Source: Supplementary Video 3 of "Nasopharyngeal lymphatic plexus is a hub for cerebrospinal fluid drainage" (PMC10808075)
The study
The authors infuse fluorescent tracers into the CSF of anaesthetised mice, surgically expose the lymphatics of the nasopharynx and neck, and image where the tracer goes.

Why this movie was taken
It is part of the tests of which throat lymphatics carry CSF. The mouse is a Prox1-GFP reporter, so lymphatics are green and their valves especially bright. Red is TMR–dextran, infused at the cisterna magna (3 µl over 3 min); related still images also have red background from the skull base. There is one panel, viewed by fluorescence stereomicroscope. The caption says onset and 120 min after infusion, but the two frames checked carry no clock or labels, so which time they belong to is unsure. Sharp focus lies at different places in the first and last frames, so some change may be refocusing. Frame interval and orientation are not stated. Scale bar 1 mm.

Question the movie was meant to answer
Which green lymphatics in the field contain red tracer, and where is it absent?

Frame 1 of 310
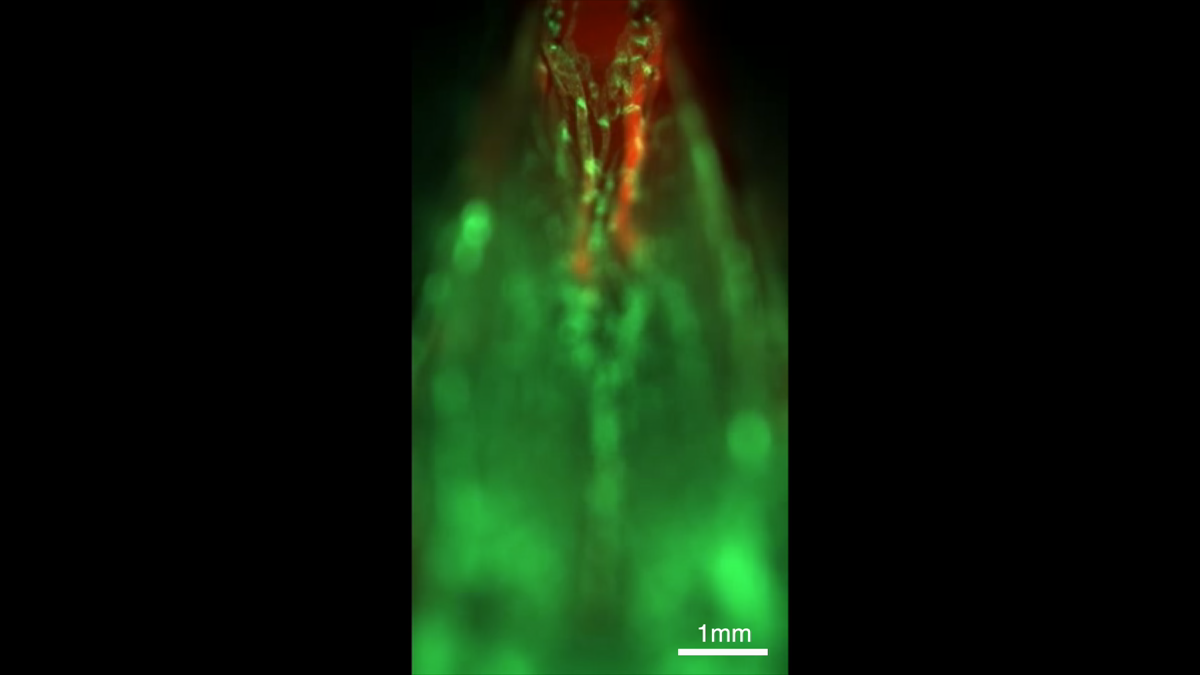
Lymphatics of the nasopharynx and neck are being tested here as an exit route for cerebrospinal fluid. Prox1, the transcription factor that maintains lymphatic identity, drives GFP in the vessel lining and most strongly at valves, so the reporter maps the vessels whether or not they carry fluid. TMR–dextran infused at the cisterna magna mixes with the CSF; this water-soluble polymer crosses cell layers poorly, so finding it inside a lymphatic implies that CSF has drained there. Valves prevent backflow, but the nasopharyngeal plexus has short valved segments without smooth muscle (PMC13669845), so active pumping probably belongs to the neck collectors downstream.

Drainage is already under way. A fine, valve-studded plexus leads into longitudinal vessels beside the midline, and tracer fills one of these strongly for about 2 mm, with bright Prox1-GFP patches, probably valves, along its length. Its partner across the midline shows weaker tracer, clearest in a short distal stretch, so filling is uneven between sides. A third, short tracer streak, about 0.3 mm long, lies along the outer edge of the upstream plexus on the partner's side. Slender vessels between them, the midline tract beyond and the lateral structures show GFP but no distinct tracer. Those farther regions are out of focus, so faint filling could be missed, and the diffuse tracer-channel glow between the plexus arms is probably skull-base background rather than CSF in lymphatics.

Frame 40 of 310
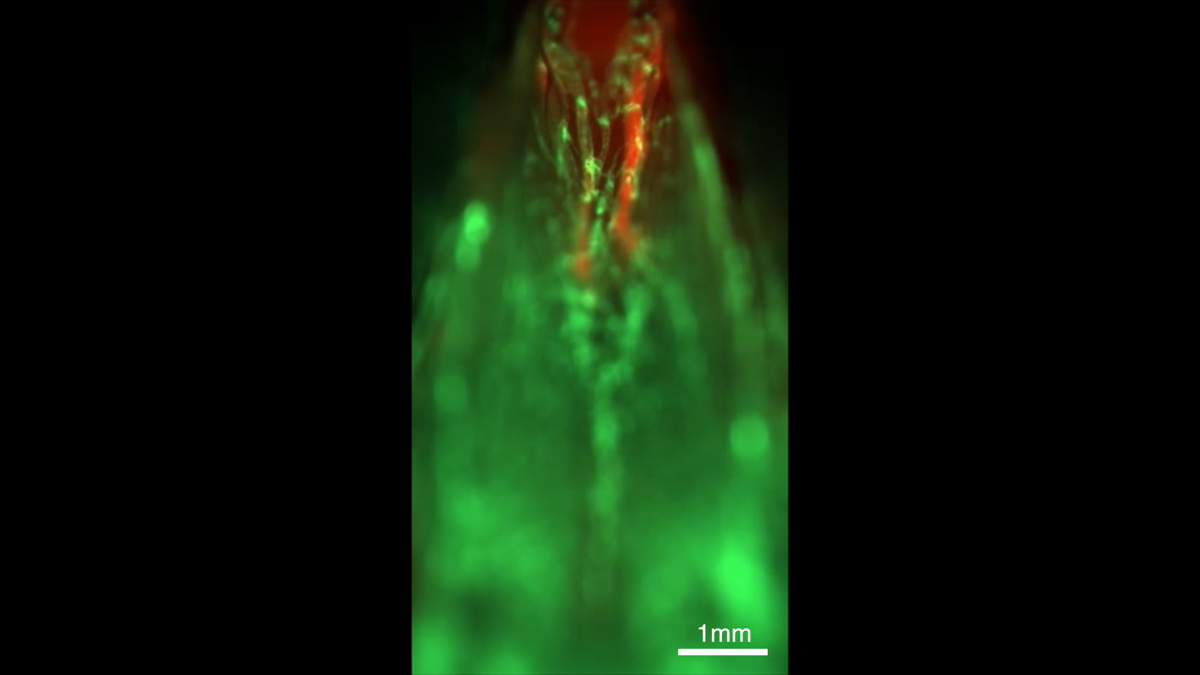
The lymphatics have not visibly redistributed CSF tracer over this interval. The tracer column in the strongly filled vessel keeps its extent, and the weaker stretch in its partner still ends at the same place, with no front moving into the midline tract. What shifts is the focal plane: the upstream plexus softens while vessels farther along sharpen gradually, so this stretch reads as a focus sweep through one drainage state, and newly visible vessels are not newly filled.

The sharper view strengthens the anatomy. Compact Prox1-GFP patches sit along the filled vessel's edges, probably at valves. In the partner, tracer first stands out at a bright Prox1-GFP cluster, continues weakly past it and is clearest about 1 mm farther on, so fluid there probably already lies on both sides of that presumed valve. Fine vessels converging on the cluster, and the slender channel between the two main vessels, remain without distinct tracer even now that they are better focused. Their lack of filling is therefore more convincing, suggesting that CSF takes selected routes here. The more distal lymphatics are still too blurred to judge.

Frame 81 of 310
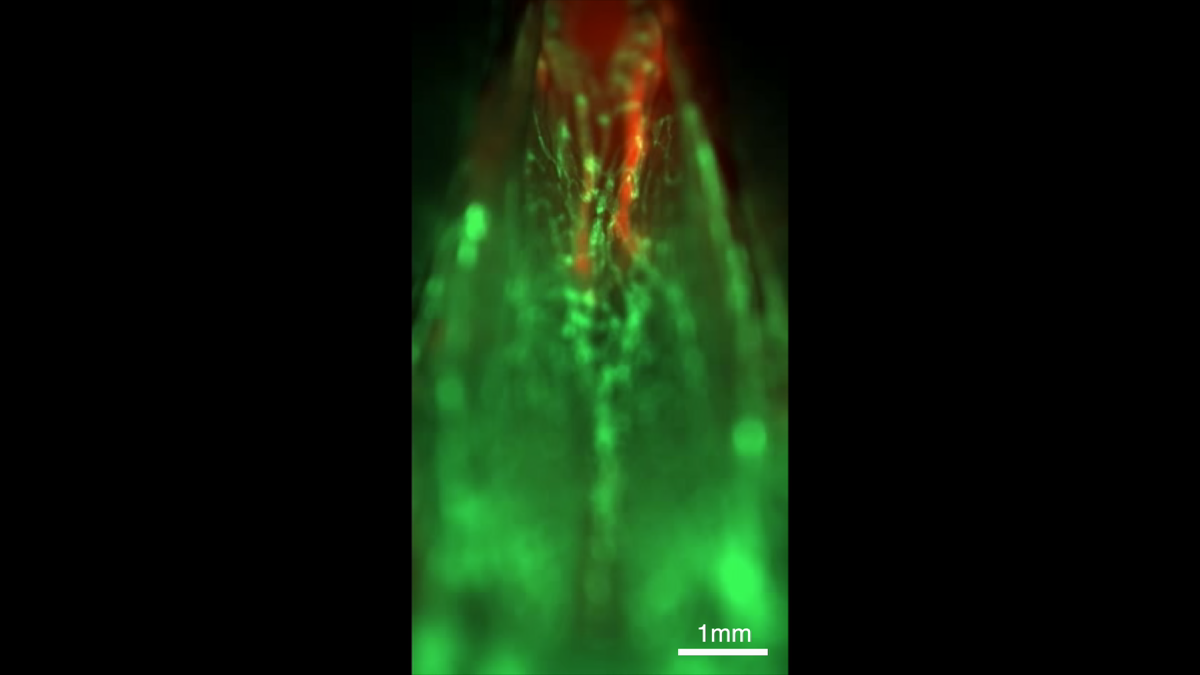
CSF tracer still occupies the same two longitudinal lymphatics, with no advance beyond their previous ends, so there is again no visible evidence of new filling. The focal plane has moved further along, revealing more of the lymphatic bed around and beyond them.

Just past the tracer-filled stretches, Prox1-GFP vessels now resolve into a beaded network whose two arms converge on the midline tract. At the near end of the arm beyond the partner, one Prox1-GFP patch holds faint tracer, about 0.3 mm past the column's bright end. This spot was already present as a blur, so it marks a continuation of the CSF route rather than a new arrival. The rest of the arms and the tract show no distinct tracer, although the tract is still soft. Fine, branching vessels beside and between the filled channels also look tracer-free. This strengthens the case that CSF uses particular channels rather than spreading through every neighbouring lymphatic.

The fine vessels are crisp while the tracer ends nearby remain blurred, so they probably lie at different depths. Much of the untraced network may therefore belong to a separate drainage bed, and the filled vessels may dive beneath tissue where tracer disappears from view. An apparent end need not mean that flow stops at a valve there.

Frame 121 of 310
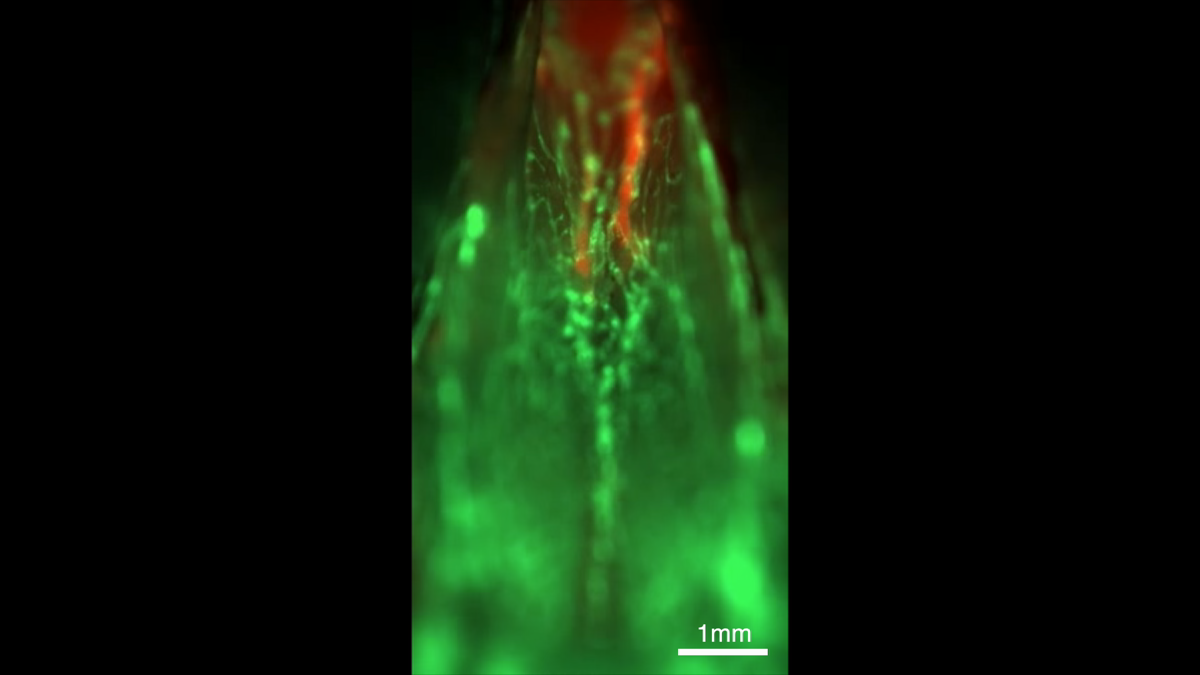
CSF tracer has not visibly moved: both filled lymphatics keep their tracer, and no front enters the vessels beyond them. Focus has moved along gradually, so what is gained is anatomy rather than flow.

The converging arms now separate into distinct Prox1-GFP patches, and the broad patch at their junction resolves into two neighbouring strands entering the midline tract. The first part of the tract looks like a chain of beads a few tenths of a millimetre apart, as expected if it is a collecting vessel with closely spaced valves, though still too soft to be certain. A second beaded chain curves laterally from near the end of the strongly filled vessel. It contains no distinct tracer, despite lying close to the filled end, and nor do the arms beyond the one faintly traced patch at the near end of the partner's arm. That patch has sharpened with its Prox1-GFP, which supports tracer inside the vessel rather than spread light from the bright column.

Fine vessels seem to cross a dim tracer glow where the strong column fades. This fits the earlier idea that the column passes deeper there, but blurred light from the column could look the same.

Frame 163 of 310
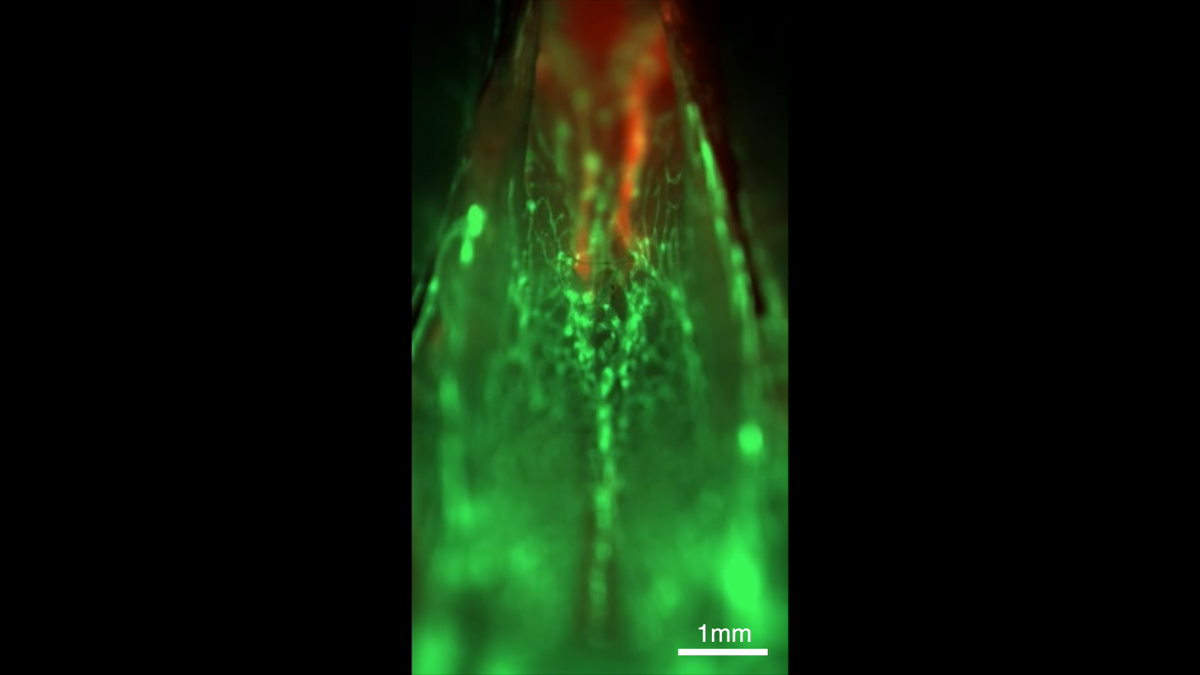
The two filled lymphatics still hold their CSF tracer without visible advance, and no new tracer appears in the network beyond them. Their tracer columns only blur as the focal plane moves away.

The converging arms now resolve into a dense mesh of small Prox1-GFP spots joined by short, looping segments, more like a branching plexus than two simple trunks. Some spots may be valves, but others could be bends or branch points seen end-on. With much of this mesh sharp, its lack of tracer is better supported. The exception is the one faintly traced patch at the near end of the partner's arm, now in focus, so the partner and this arm are probably continuous there.

Fine Prox1-GFP branches wrap the partner's tracer end, and a thin, dark, non-fluorescent strand crosses it. Both sharpen while the tracer softens, so the filled vessel probably runs beneath them and focus is moving toward the viewer. Hidden continuation of the filled vessels therefore remains possible.

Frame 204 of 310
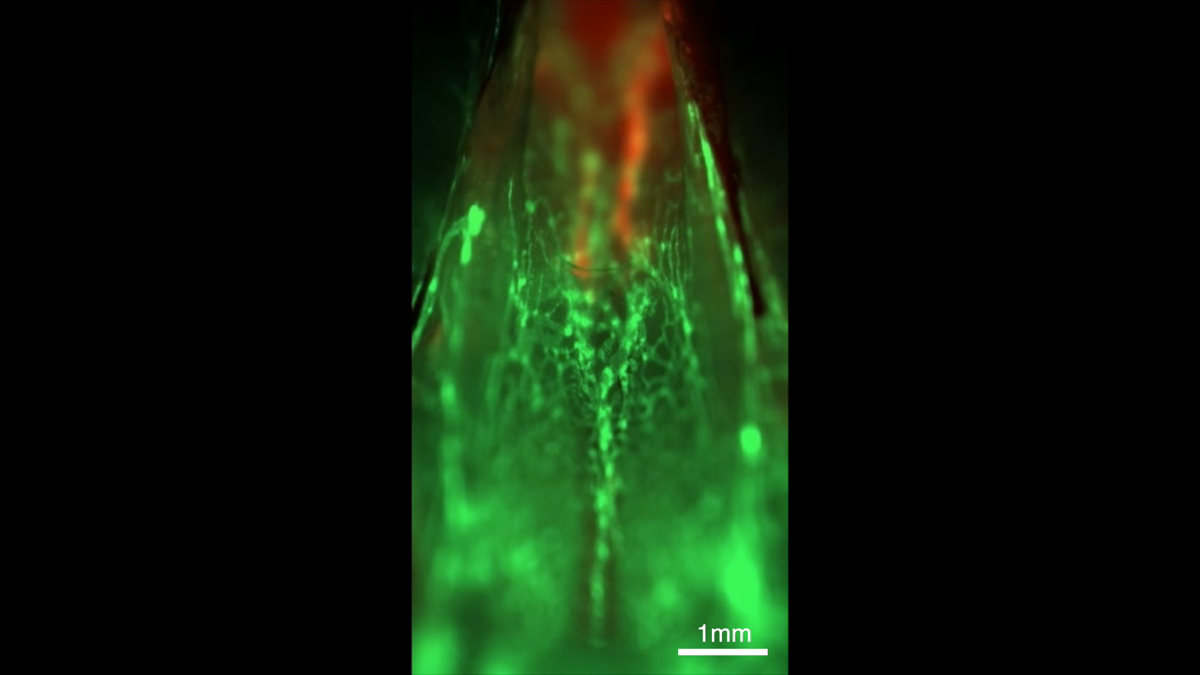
The lymphatics still hold CSF tracer in the same channels, with no visible advance, while the sweep brings more of the untraced bed into focus. Beyond the filled ends, the Prox1-GFP mesh now reads as a true network: thin segments join into closed loops on both sides of the midline and link the converging arms to the lateral beaded chains. Such interconnection would let lymph take alternative routes, yet none of these loops contains distinct tracer. They probably drain local mucosa, or connect to the filled channels where valves or pressure keep CSF out; the movie cannot separate these.

The midline tract is sharper, with an irregular outline and small side spots. That weakens my earlier reading of it as a single valved collecting vessel; it may be several strands bundled together.

Far to one side, a smooth vessel curves away from a two-lobed Prox1-GFP patch and carries further spaced patches, more convincingly a valved collector. It too lacks distinct tracer. A short tracer-channel streak, about 0.3 mm long, lies just beside it without matching Prox1-GFP. It sharpens in place rather than arriving, so it could be tracer outside lymphatics or tissue autofluorescence, and it is not evidence that the collector carries CSF.

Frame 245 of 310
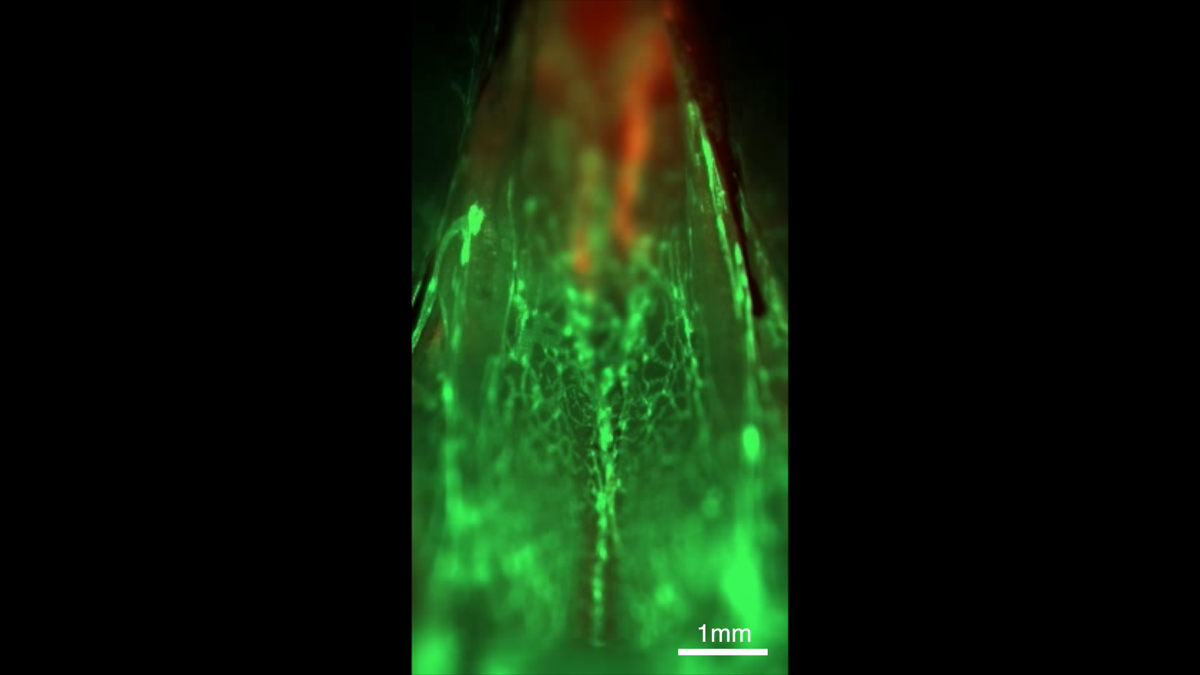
The lymphatics still show no visible CSF movement: tracer stays in the same two channels, which only blur further. What this interval adds is how the untraced bed is built.

On both sides of the midline, the Prox1-GFP network now resolves into a honeycomb of thin-walled polygons, roughly 0.1–0.3 mm across, with small bright nodes at many junctions. Elsewhere, such closed meshes are typical of initial or pre-collecting lymphatics that absorb local tissue fluid, so this is probably a mucosal plexus. The sharp loops contain no distinct tracer, which favours local drainage over a CSF route.

The midline tract separates partway along into several fine strands that converge and splay, supporting the bundle reading over a single collector; its farther part still looks beaded. The inner arms blur as the outer honeycomb sharpens, so the bed probably slopes in depth, and links between the arms and the filled channels cannot be excluded.

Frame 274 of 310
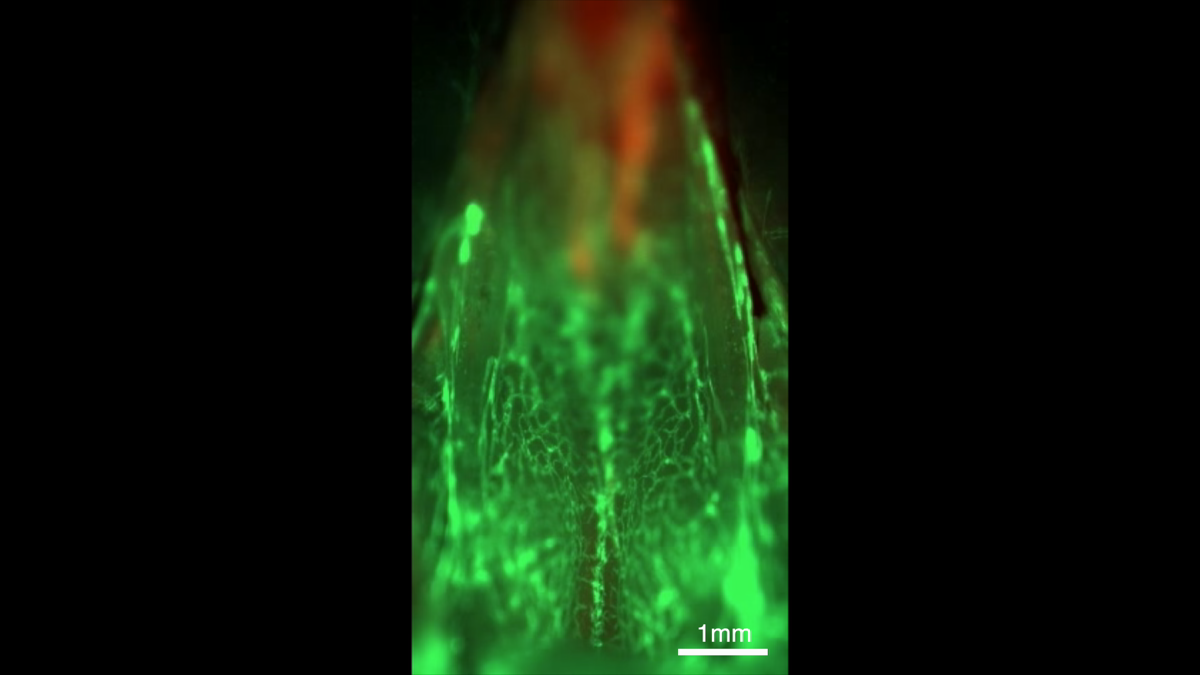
The lymphatics still show no CSF redistribution: both tracer columns keep their ends and only blur further, while focus moves along the untraced plexus. Its Prox1-GFP honeycomb proves to be continuous, narrowing from broad polygons on each flank into a finer, elongated mesh that runs along both sides of the midline tract. This suggests one sheet of mucosal lymphatics lining a curved surface.

The far midline tract, which I earlier called beaded, now has a ragged outline with short side strands, so its beads were probably blurred branch points rather than evenly spaced valves. A faint tracer-channel glow borders it, but it fills the gaps between vessels and was already present, so it is more likely tissue background than drained CSF.

Farther out, slender parallel vessels and spindle-shaped Prox1-GFP segments sharpen without distinct tracer. They could be collectors serving this plexus, though no clear junctions with it are visible.

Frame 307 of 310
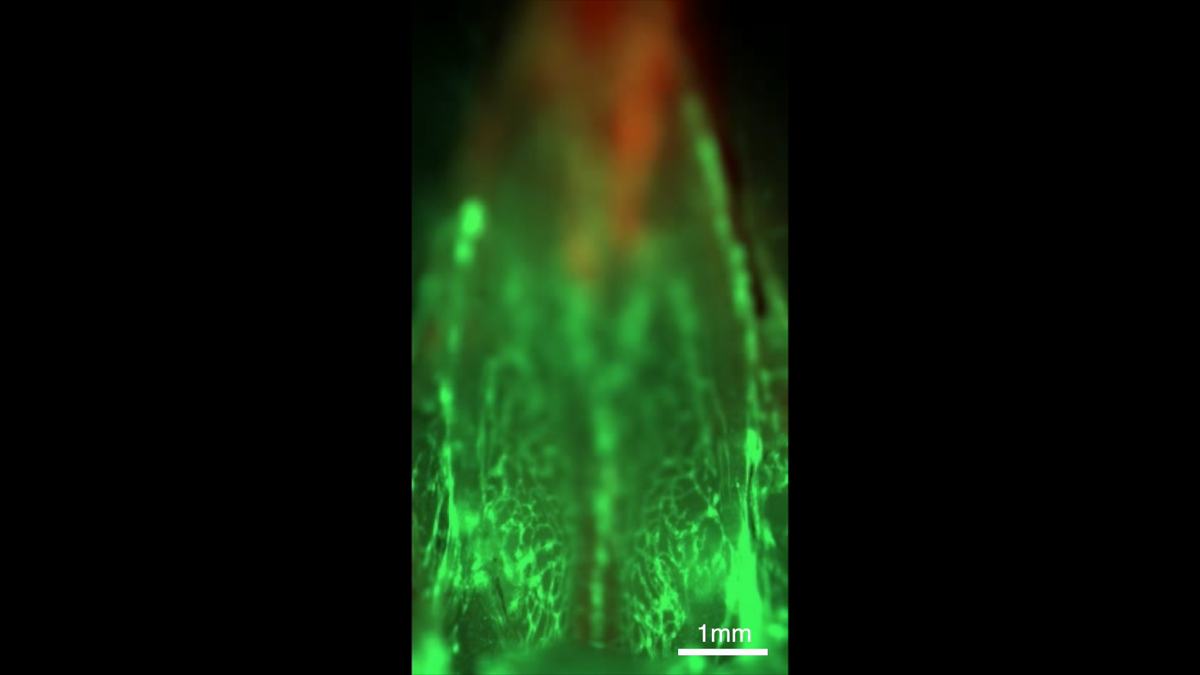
The lymphatics end this sweep with CSF tracer in the same two longitudinal channels; their columns blur without lengthening, so the movie gives no visible evidence of flow into the plexus. Focus now reaches the far flanks, where soft Prox1-GFP patches resolve into a crowded mesh of thicker, irregular segments on each side of the midline. This mesh continues the honeycomb and contains no distinct tracer, extending the case for a local mucosal network that CSF largely bypasses.

The midline tract blurs back into apparent beads as the flanks sharpen, supporting the correction that its beads came from defocus, and it probably lies deeper, in a groove between them.

On one flank, fine branches meet at a bright node and seem to extend toward an intensely Prox1-GFP-positive lateral structure. That is a candidate outlet from the plexus, though overlap is possible. The structure's identity is unclear, and its brightness could mask weak tracer.

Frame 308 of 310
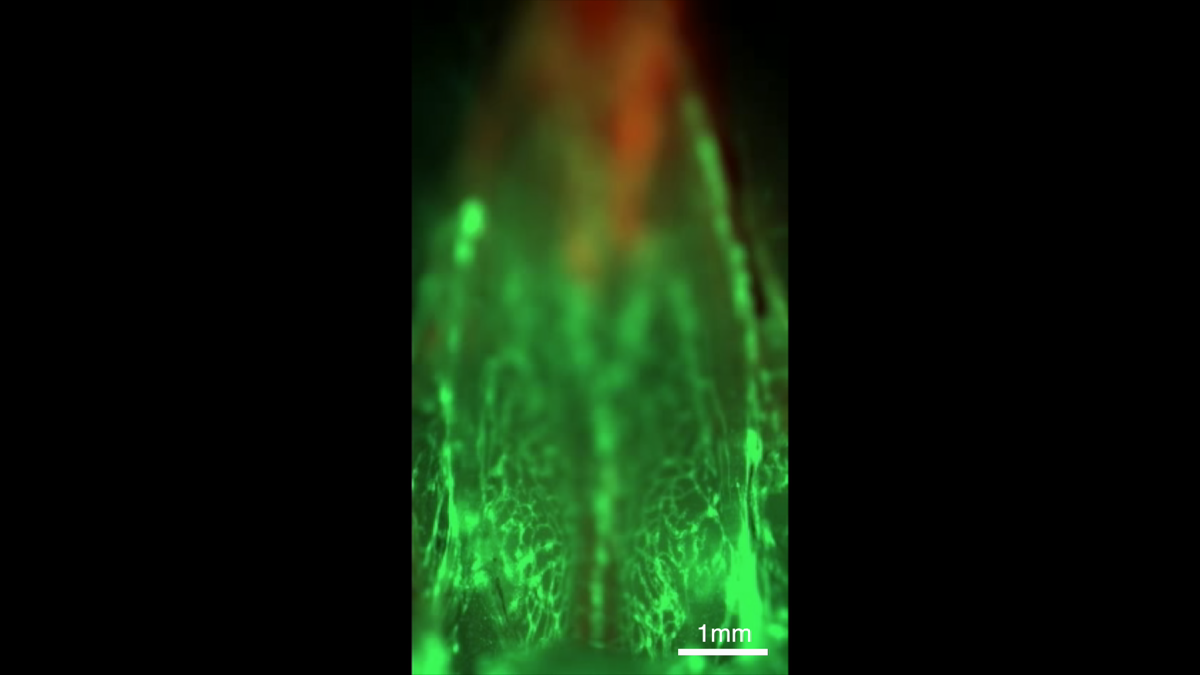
The lymphatics did not visibly change across this single-frame step. CSF tracer stays in the same two longitudinal channels with their ends in place, and the Prox1-GFP honeycomb on the flanks shows no distinct tracer. The small differences in the blurred tracer region are no larger than a slight focus change or image noise, so they are not evidence of flow.

One frame is probably too short to show filling, and a steady column does not mean stagnant lymph. Tracer entering and leaving at similar rates would look the same. The nasopharyngeal plexus lacks smooth muscle (PMC13669845), so its lymph may move without rhythmic wall contraction, and vessels this blurred could hide valve movement. The movie therefore supports selective tracer distribution, but not how fast CSF drains. The absence of tracer is best supported in the sharp flank mesh and much less certain near the defocused channel ends, where links to the plexus could still be hidden.

